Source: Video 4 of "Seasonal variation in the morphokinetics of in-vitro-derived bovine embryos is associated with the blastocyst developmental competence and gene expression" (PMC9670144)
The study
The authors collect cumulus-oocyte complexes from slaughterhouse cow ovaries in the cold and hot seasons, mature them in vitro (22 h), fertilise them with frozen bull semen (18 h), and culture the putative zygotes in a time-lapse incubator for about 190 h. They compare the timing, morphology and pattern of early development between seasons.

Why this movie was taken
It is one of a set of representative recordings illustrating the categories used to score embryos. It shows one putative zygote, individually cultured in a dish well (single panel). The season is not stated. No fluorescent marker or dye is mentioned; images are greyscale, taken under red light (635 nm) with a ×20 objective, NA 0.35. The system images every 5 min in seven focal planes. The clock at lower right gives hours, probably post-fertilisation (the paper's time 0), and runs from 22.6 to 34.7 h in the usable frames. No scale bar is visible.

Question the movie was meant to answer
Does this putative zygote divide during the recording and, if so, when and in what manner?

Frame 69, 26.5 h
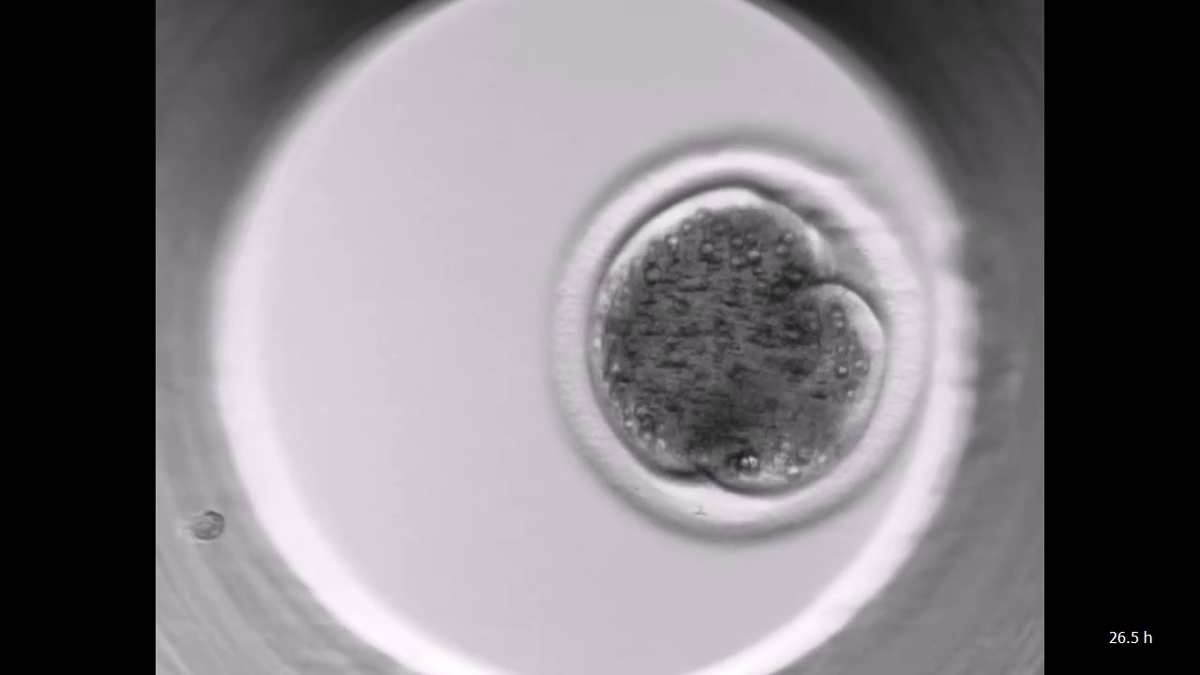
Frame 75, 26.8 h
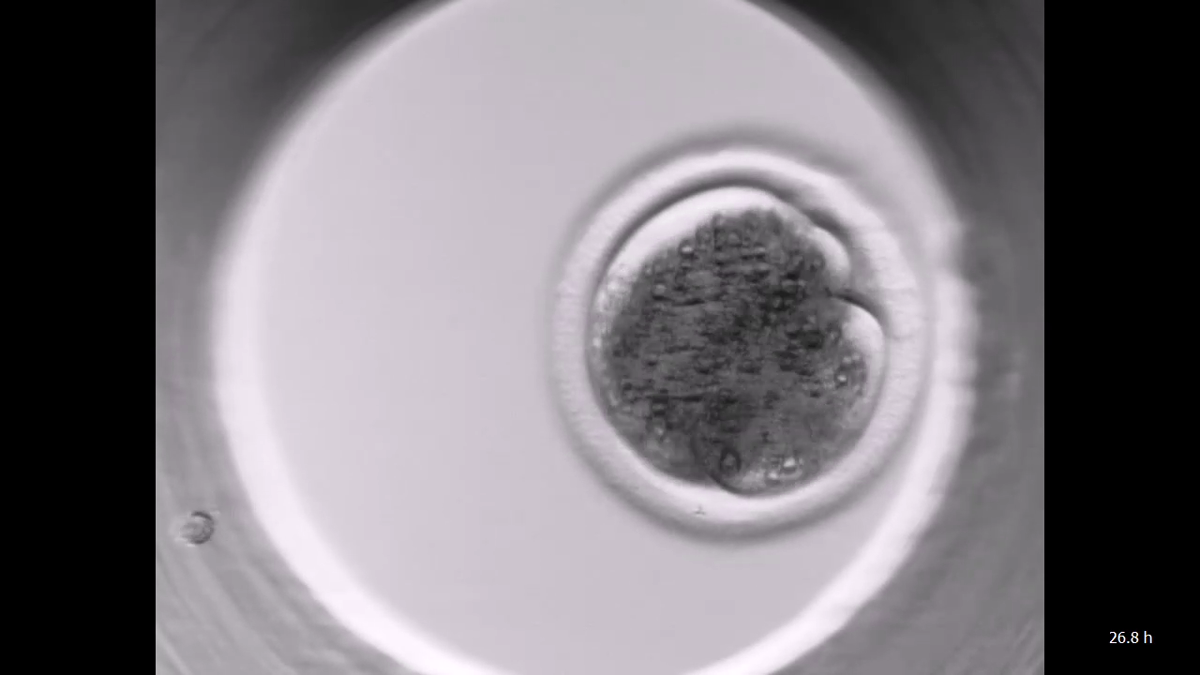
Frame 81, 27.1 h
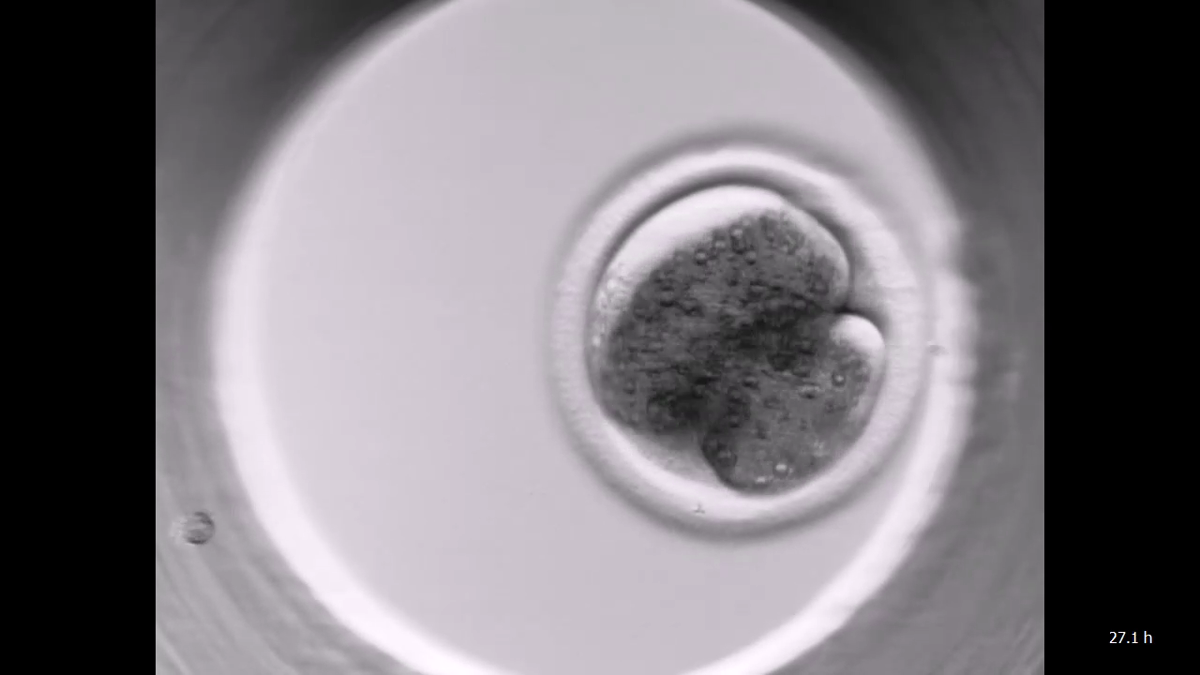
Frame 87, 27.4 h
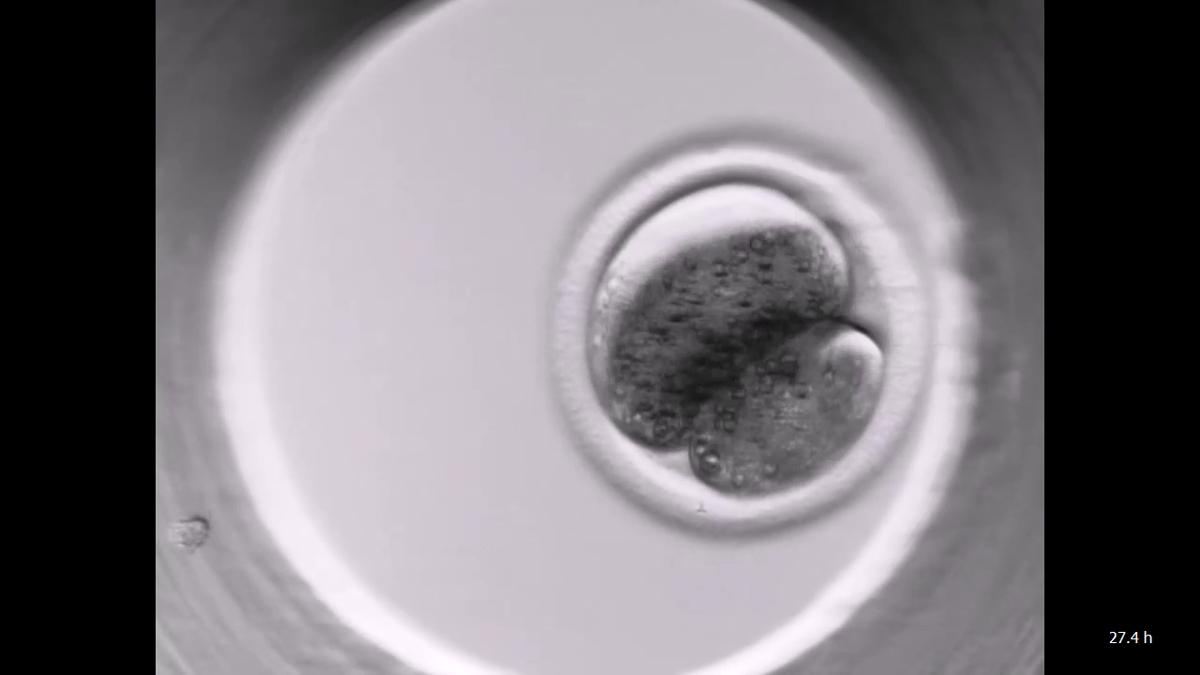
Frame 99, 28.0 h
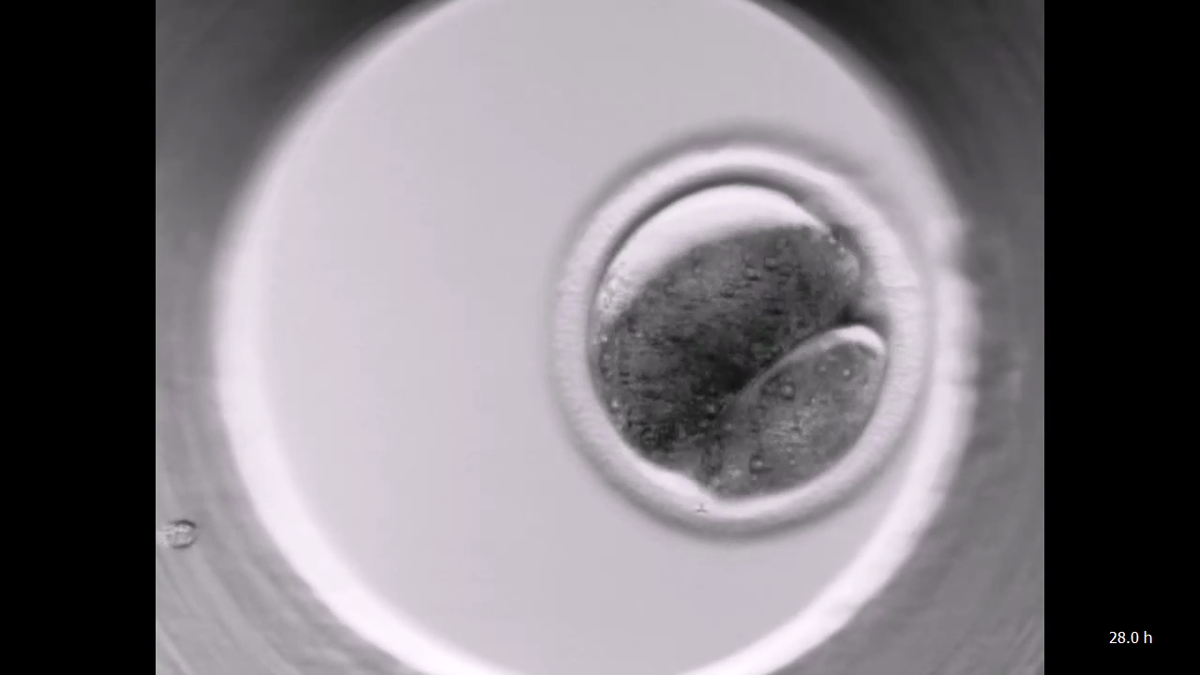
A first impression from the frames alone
Dark cytoplasm appears to be sorted into the larger daughter as the furrow closes. Seen: at 26.5 h the future smaller cell is about as dark and granular as the rest. By 27.3-27.7 h it is clearly paler, while dark material gathers on the larger cell's side of the contact, and the contrast persists to 29.2 h and later. Known: lipid droplets and other organelles darken bovine cytoplasm. Inference: organelles could be displaced through the still-open furrow before separation, leaving the smaller cell poorer in them per unit volume as well as smaller. A thinner smaller cell, or overlap of the larger cell, would give the same look.

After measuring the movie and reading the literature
Small cell looks paler mainly because it's smaller
When this one cow zygote splits into a large and a small cell, the small cell turns paler and a dark band gathers on the large cell's side, but the overall paleness is about what a smaller, probably thinner cell would give, and dark material near the new contact also appears in four embryos that divided in other ways.

The test that would settle this, dark content per cell volume, cannot be run: the movie is one view of seven planes with no label. What follows concerns one embryo.

This bovine zygote cleaves unequally between about 26 and 28 h. The first reader saw the smaller daughter become paler while dark cytoplasm collected on the larger daughter's side, and suggested organelles are sorted into the larger cell.

The appearance is real. Optical density in the small cell's core falls from about 0.84 to 0.62 and stays low. A band along the contact rises from 0.80 to 1.57, then the darkest material shifts to one end of the large cell. Lamp and total embryo density are steady.

The overall paleness does not require sorting. A transmitted-light image reports material per area, so a thinner cell looks paler at equal concentration. Just after division the small cell is 0.63 times as dark per area as the large one and 0.64-0.70 times as large in linear size; its share of total darkness is 0.22-0.24 against an estimated volume share of 0.23-0.26. The size-corrected index is 0.93 and 0.96, later 1.22 and 1.13. Moving a fifth of its material on paper would give 0.70-0.73.

Some measurements go the other way. The early index is lower than in movies 1, 2 and 5 (1.03-1.20). A long-axis depth model gives 0.88 at the end. The index drifts, so the correction is good to some 20%. If the small cell is a deep disc and the large one is not, roughly 30% could have moved. The dark pool in the large cell has no counterpart in the small one, so dark cytoplasm is unevenly placed.

Dark material near the new contact appears in 4 of 4 other movies, weakest in movie 1, none scored as unequal. In the three two-cell movies the dark side is the cell with larger projected area in two and the smaller in one, so no rule follows. The small cell is as pale as its size predicts in 2 of 3; in movie 5 it is darker.

Flow across the furrow is neither shown nor excluded, as tracking failed.

The source paper pictures what looks like this embryo (Fig 3c') and mentions unequal organelle inheritance as a suggestion; Figure 2 does not measure it. In mouse zygotes, mitochondrial share correlates with cell-size asymmetry after actin disruption. I judge the paleness mostly an optical consequence of size, plus ordinary cytoplasmic patchiness, at about 65%.

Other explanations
(a) Real bulk export of dark organelles through the open furrow, leaving the small cell poorer per volume (about 17%). For: fixed-position OD falls in the small core while the perpendicular kymograph shows dark traces converging on the contact from both sides before closure; over the later small-cell footprint mean OD falls 0.75 to 0.64-0.68 and over the large rises 0.88 to 0.99-1.05; index below the other movies at f93-111. Against: OD share matches estimated volume share, and the index is higher later. Flow across the furrow untested (a check failed).
(b) A pre-existing dark pool that falls on one side of the plane, as passive partition (about 13% as main cause; plausible as an addition). For: zygotes in movies 1, 3 and 5 have eccentric dark patches before division. Against: in movie 4 no comparably dark pool is measured before f63 (pole OD 0.98-1.14).
(c) Directional shading or a tilted contact darkening the upper cell's contact side (about 4% alone; may contribute to the band). For: upper-facing rims are bright, and in movie 2, with a horizontal furrow, the band is also on the upper cell, OD 1.13-1.25 vs 0.90-1.02. Against: in movies 1 and 5, with near-vertical furrows, one side is also darker; in movie 4 the pool lies well inside the large cell by 34.7 h.
(d) Lamp drift, display scaling or splicing (under 1%): background and total OD are stable.

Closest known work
Nearest opened: PMC12339001 (passages), mouse zygotes: mitochondria normally partition evenly; Drp1 loss gives clumped, unequal inheritance; actin disruption gives mitochondrial asymmetry that correlates with cell-size asymmetry. Same: organelle share tracks cell size. Differs: mouse, labelled, perturbed.
PMC9670144 (opened; source): pictures this kind of embryo and states unequal organelle inheritance as a suggestion.
PMC5945782 (opened, passages): bovine embryos have lipid-rich dark cytoplasm; in the passages read, no partition measurement.
PMC9604948 (opened, passages): same group; unequal cleavage defined by size.
PMC10036495 (opened, passages): unequal bovine blastomere size and nuclear errors; not cytoplasmic darkness.
PMC11741683 (search listing only): animal and vegetal materials at first mouse cleavage.
Left as new: only an uncalibrated darkness-per-size estimate in one unequal bovine embryo. I found no paper measuring darkness per volume in such embryos, with 6 of 10 searches used.

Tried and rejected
TV-L1 optical flow for granules crossing the furrow: recovered a synthetic 3,2 px shift but gave erratic values of tens to over 100 px per step on real consecutive frames; no conclusion. Texture SD as a sign of organelle loss: rejected because it recovers while the mean stays low. The 'mirror' region on the large cell's far side (falls to 0.46) was dropped because the cell retracts from it, exposing clear space. My first draft put the hidden depletion limit at 20%; mixed cell shapes raise it to about 30%. Outlines were hand-drawn, exclude clear cortical zones, and were jittered by 5 px SD in all four two-cell movies.

